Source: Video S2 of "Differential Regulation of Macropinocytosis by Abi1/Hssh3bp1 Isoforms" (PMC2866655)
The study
The authors work with LNCaP cells, a human prostate cancer line with very low levels of its own Abi1, a protein of the actin-regulating Wave 2 complex. They make lines stably expressing Abi1 isoform 2 or 3 and compare fluid uptake (macropinocytosis), Rac1 activity and cell spreading. Uptake is followed with Alexa Fluor 647, a water-soluble dye that does not cross the plasma membrane.

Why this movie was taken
It is part of the basic description of the uptake assay. Living LNCaP cells, apparently not transfected (the caption names no isoform), were filmed in medium containing 25 µM Alexa Fluor 647 without washing it out. The companion Video S1, apparently the same recording, was taken after 1 h in the dye and merges DIC with the dye channel. This movie is the DIC (Nomarski) channel alone, in grey, so the dye is not shown. One panel; the printed clock runs from 0 to 1123 s over 66 frames, about 17 s apart if evenly spaced. No scale is given.

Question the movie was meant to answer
What structures can be seen by DIC inside a living cell bathed in the dye, where are they, and do they move or change over time?

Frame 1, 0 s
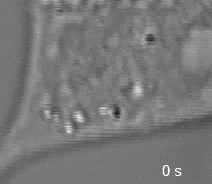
An LNCaP cell is sampling the medium around it. In macropinocytosis, Rac1 activates the Wave 2 complex, of which Abi1 is a part, and Arp2/3-driven actin then pushes up membrane ruffles that can close around a gulp of fluid. In macrophages, the resulting macropinosomes mature and merge with lysosomes (PMC2726762). LNCaP cells have little Abi1, so this recording shows what an apparently unmodified cell contains while it sits in dye. DIC reports gradients in refractive index, so on its own it cannot show which compartments hold dye.

At the start, the cell is spread and attached: two smooth, concave margins converge into a tapering process, a shape expected of an edge under tension between adhesions, and neither margin shows an obvious ruffle. Several compact, high-contrast bodies cluster in the cytoplasm near the base of this process and along the adjoining margin, with one dark body deeper inside. Some look mainly bright and others mainly dark. In the companion dye recording of the same cell (Video S1), the dark body near the margin and the deep dark one hold dye, while the clearly bright bodies inside the cell do not, so dark bodies are probably watery compartments of swallowed fluid and bright ones dense contents such as lipid. The larger, smooth pale area deeper in the cell holds no dye there, so it is more likely part of the nucleus, perhaps a nucleolus, than a fluid-filled vacuole. Whether the dark bodies came from macropinocytosis or another endocytic route, one frame cannot say.

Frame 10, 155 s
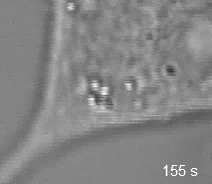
The cell is gathering its granules and drawing in one flank. The bodies strung along the base of the process stay spread out for about the first 70 s, then within a single 17 s step, by 86 s, they are packed into a tight group farther from the process, where by 104 s individual bodies can still be resolved, so clustering is not fusion. This lull followed by a jump is more typical of motor-driven transport, probably dynein on microtubules as for late endosomes and lysosomes, than of diffusion.

Meanwhile, the flank leading into the process withdraws by a little more than half the diameter of the large pale area, most of it by about 104 s. The pale area moves only about a quarter as far, and mainly at the end, so this is chiefly retraction rather than drift, perhaps from actomyosin tension. Cytoplasm dragged inward may carry granules too, but they travel farther than the margin. No ruffle or cup forms, so new uptake is not visible here.

The pale round body is gone by 104 s, and the deep dark one fades nearly in place. Its dye weakens at the same time in the companion recording, as expected if it is leaving the focal plane, so its fading need not mean that its contents changed.

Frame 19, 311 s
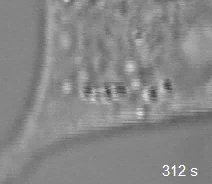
The cluster is packing and then coming apart, so the granules are travelling along shared paths without merging. By 207 s the bodies sit so close that they could pass for one large vesicle with a dark rim, but separate bodies are distinct again by 242 s. They are still compact at 294 s, then within 17 s spread into a row roughly parallel to the nearby cell margin. This argues for crowding, perhaps with tethering, over lasting fusion. The row probably follows a microtubule, with kinesin and dynein competing, as they do on lysosomes elsewhere (PMC9452499). That makes my earlier emphasis on dynein too one-sided, since bodies now lie on both sides of the former cluster.

A dark body deeper in the cell, if it is the same one throughout, jumps inward between 190 and 207 s and has come about halfway back by 224 s, also suggesting reversible transport. It carries dye in the companion recording, so this is swallowed fluid being moved. Late in the interval, the flank beside the process moves back outward, but the large pale area shifts by a similar amount, so the cell or stage is moving as a whole rather than the edge protruding. That edge stays smooth, with no visible ruffle or cup, so these granules cannot be identified as newly formed macropinosomes.

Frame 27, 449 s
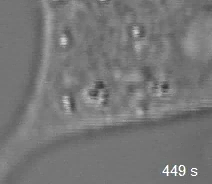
The cell keeps bunching and redistributing the same group of granules, so the traffic is reversible with little net delivery. The row collapses into a loop within 17 s, stretches along its former line by 363 s, then becomes compact again by 432 s. Its return to that line fits a shared track, but the loops and clumps make my single-microtubule picture too simple; crossing tracks or loose tethers are likelier. Two bright bodies near the process now stand apart from the cluster.

The dark pair deeper in the cell appears as one body at 432 s but two at 449 s, consistent with overlap rather than lasting fusion. The bright body between the groups becomes two-lobed at 397 s, then fades: division, separating neighbours and loss of focus all remain possible.

A pale body moves out toward the flank beside the process over several frames and touches it at 415 s; 17 s later a similar body lies well inside. If it is the same one, it crept outward and left in a single fast run, as a motor-driven granule could. Without a visible cup, its presence at the membrane is not evidence of uptake.

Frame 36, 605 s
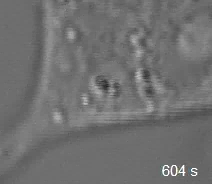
The cell is now moving individual granules in different directions, so its traffic is not all back-and-forth. The crowded group repeats its cycle: it unrolls into a chain with at least three distinct bodies by 518 s, packs into a wedge by 552 s and begins to open again at 604 s. The bodies still separate after packing, which favours loose tethering or crossing tracks over fusion.

Beside it, two bright bodies stay close together until 518 s, then part: one travels out toward the process, while the other ends up beside the cluster. Neighbours moving in opposite directions cannot both be following a bulk cytoplasmic flow, so motors are probably pulling them separately. My "little net delivery" therefore holds for the cluster but not for the outbound granule.

The deeper dark pair also separates and, if these are the same bodies, shifts toward the cluster, forming a column with bright bodies that runs beside the smooth zone around the large pale area, probably the edge of the nucleus, and reaches the adjoining margin. It perhaps follows another microtubule. No ruffle or cup appears at the margins.

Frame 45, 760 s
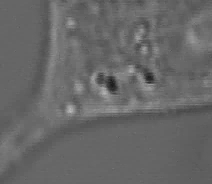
The cell keeps exchanging granules between its two groups, again without lasting fusion or clear net delivery. The cluster fans into an arc of dark bodies at 621 s and is a compact clump by 656 s, with another dark body and some bright ones in the gap beside the deeper column. It opens into a three-body chain by 725 s, and two dark bodies dominate at 760 s. Granules probably switch among crossing tracks there, although changing focus could also reveal or hide bodies.

The deeper dark pair overlaps at 621 s, looks double again at 725 s, and is one elongated shape at 760 s. The column breaks up, weakening my single-microtubule reading of it.

The granule I called outbound stalls at the base of the process and by 760 s lies farther inward, so it was not lasting delivery. From about 670 s the margins and large pale area shift together by about a quarter of the pale area's width, so whole-cell movement or stage drift explains part of that return. The process itself now shows a dark oval between pale ends, clear from 656 s, which could be a compartment inside it or a gap between two strands. The pale area's centre also darkens inside a pale rim, but it gains no dye in the companion recording, so it is not filling with medium. No ruffle or cup appears.

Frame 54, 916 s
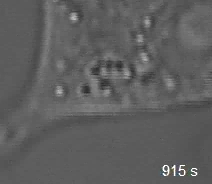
The cell is loosening its granule cluster, which turns out to hold more bodies than its packed form suggested. The two dark bodies that dominated at 760 s give way to an arch around a bright body by 829 s, then two parallel columns by 864 s. At least five dark bodies stand apart at 898 s, and 17 s later most form a curved row with two below it. The arch could pass for a rimmed vacuole, but it breaks up, so it was a grouping of granules. My two- and three-body descriptions were therefore probably undercounts from overlap, although some granules may have joined from the deeper group, whose dark body fades as one appears nearer the cluster at 829 s.

Bright granules line up again deeper in the cell by 898 s, perhaps on a reused track or by returning to focus. The flank beside the process and the large pale area shift the same way, suggesting whole-cell movement or drift rather than protrusion. The margins stay smooth, with no visible uptake.

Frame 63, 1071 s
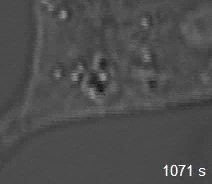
The cell is extending its flank beside the process while its granules keep sorting independently. The flank advances steadily and the large pale area barely shifts, so unlike the shift in my last note, this is not mainly drift. A bright granule near the flank moves with it, suggesting that peripheral cytoplasm follows. The edge stays smooth, with no visible ruffle or cup, so gentle spreading or relaxed tension is likelier than macropinocytic ruffling.

The cluster breaks into subgroups at 933 s, is still resolvable as several bodies at 1002 s, and packs again by 1019 s, leaving one dark body on its inner side. Both the clump and this body carry dye in the companion recording, so swallowed fluid is held in separate compartments that meet and part. If it is the same granule, it stays apart until 1037 s and is back beside the cluster by 1054 s, as expected if individual bodies pause and re-engage tracks or tethers. A bright granule near the process base also wavers, then ends nearer the cluster, while another bright one shifts toward the process. These opposing movements again argue against flow alone. The deeper line of bright bodies thins out, perhaps through transport or defocus.

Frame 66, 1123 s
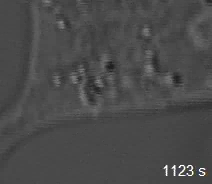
The cell is still redistributing its granules as the recording ends, and it is splitting its crowded group once more. The inner dark body separates from the cluster again by 1088 s and then barely moves, while the rest packs tightly and shifts and stretches toward the adjoining margin by 1123 s, so much of the widening gap comes from the cluster's own movement. One body standing still while its neighbours travel again fits intermittent motor engagement. Two bright granules near the process base part and rejoin without merging. In the deeper group, a dark body stands farther from the cluster from 1106 s, beside a dark elongated streak; it may have travelled there or come into focus.

The flank beside the process keeps advancing as the large pale area shifts inward, so local spreading probably continues. Its edge remains smooth. Over nearly 19 minutes, this cell shows persistent, mobile granules but no visible uptake event. In the companion recording the clump and the separate dark body still hold dye, so the cell is carrying fluid it took in earlier rather than visibly swallowing more.

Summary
In macropinocytosis, Rac1 and the Wave 2 complex drive actin ruffles that can seal around fluid; in other cells, the resulting vesicles then mature and merge with lysosomes (PMC2726762). This LNCaP cell shows no ruffle or cup at its visible margins, but it keeps moving granules it already contains, and the companion dye recording shows that the dark ones among them hold swallowed medium. At 0 s the granules are scattered near the base of a tapering process. They gather abruptly by 86 s, form a row by 312 s, and bunch and spread repeatedly, with a clump and a deeper column at 604 s, at least five dark bodies apart around 898–915 s, and a tight group with a separate dark body at 1123 s. Abrupt steps, pauses and opposing paths suggest microtubule motors with loose tethering; repeated separation argues against lasting fusion. Meanwhile the flank beside the process retracts until about 170 s, mostly in the first 100 s. It then shifts back and forth largely together with the large pale area, through movement of the whole cell or stage, and from about 915 s advances on its own, probably through changing tension or adhesion.

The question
By DIC, the living cell shows compact dark and bright granules near the process base, along the adjoining margin and deeper in the cell, plus a large pale area and the smooth cell edges. The granules clearly move and regroup: compare the scatter at 0 s, the row at 312 s, the clump and column at 604 s, the curved row at 915 s and the regrouping at 1123 s. DIC alone cannot say which hold dye, but the companion Video S1 shows the same cell frame for frame: about 70% of the most strongly dark bodies inside the cell overlie dye, against about 5% of equally strong bright ones. The dark, DIC-negative granules are therefore mostly compartments of ingested fluid, and the bright ones probably dense bodies such as lipid droplets. Dye near the edges and in the process merges with the dye outside, so bodies there cannot be judged. Overlap and focus prevent reliable counts, and no uptake event is visible, so the route of entry, and whether the dark bodies are macropinosomes or lysosomes by now, stays open.

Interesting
1. The fluid-filled granules crowd repeatedly without lasting fusion. They may be tethered, or meet at crossing tracks. I am fairly confident about the separations but not the mechanism. Faster three-dimensional imaging of two dyes given one after the other, with LysoTracker and labelled microtubules, with and without nocodazole, would show whether crowded granules exchange contents.

2. The flank beside the process retracts and later re-advances with a smooth edge. This may reflect cycling tension and adhesion rather than ruffling. I am fairly sure of the first retraction and the last advance, because the large pale area does not share most of them; the shifts between, including a long shift of the adjoining margin around 670–830 s, are largely shared. Actin and paxillin markers with a fixed reference, plus mild ROCK inhibition, would separate contraction from drift; comparing Abi1-expressing lines would show whether Abi1 matters.

3. The large pale area is probably a nucleolus. It never holds dye, and it sits in a smooth zone that granules mostly skirt, as expected of a nucleus. From about 604 s its centre darkens within a pale rim, which may be a change of focus or of its internal structure. My confidence is moderate. A nuclear stain, a nucleolar marker and a z-stack would settle it.

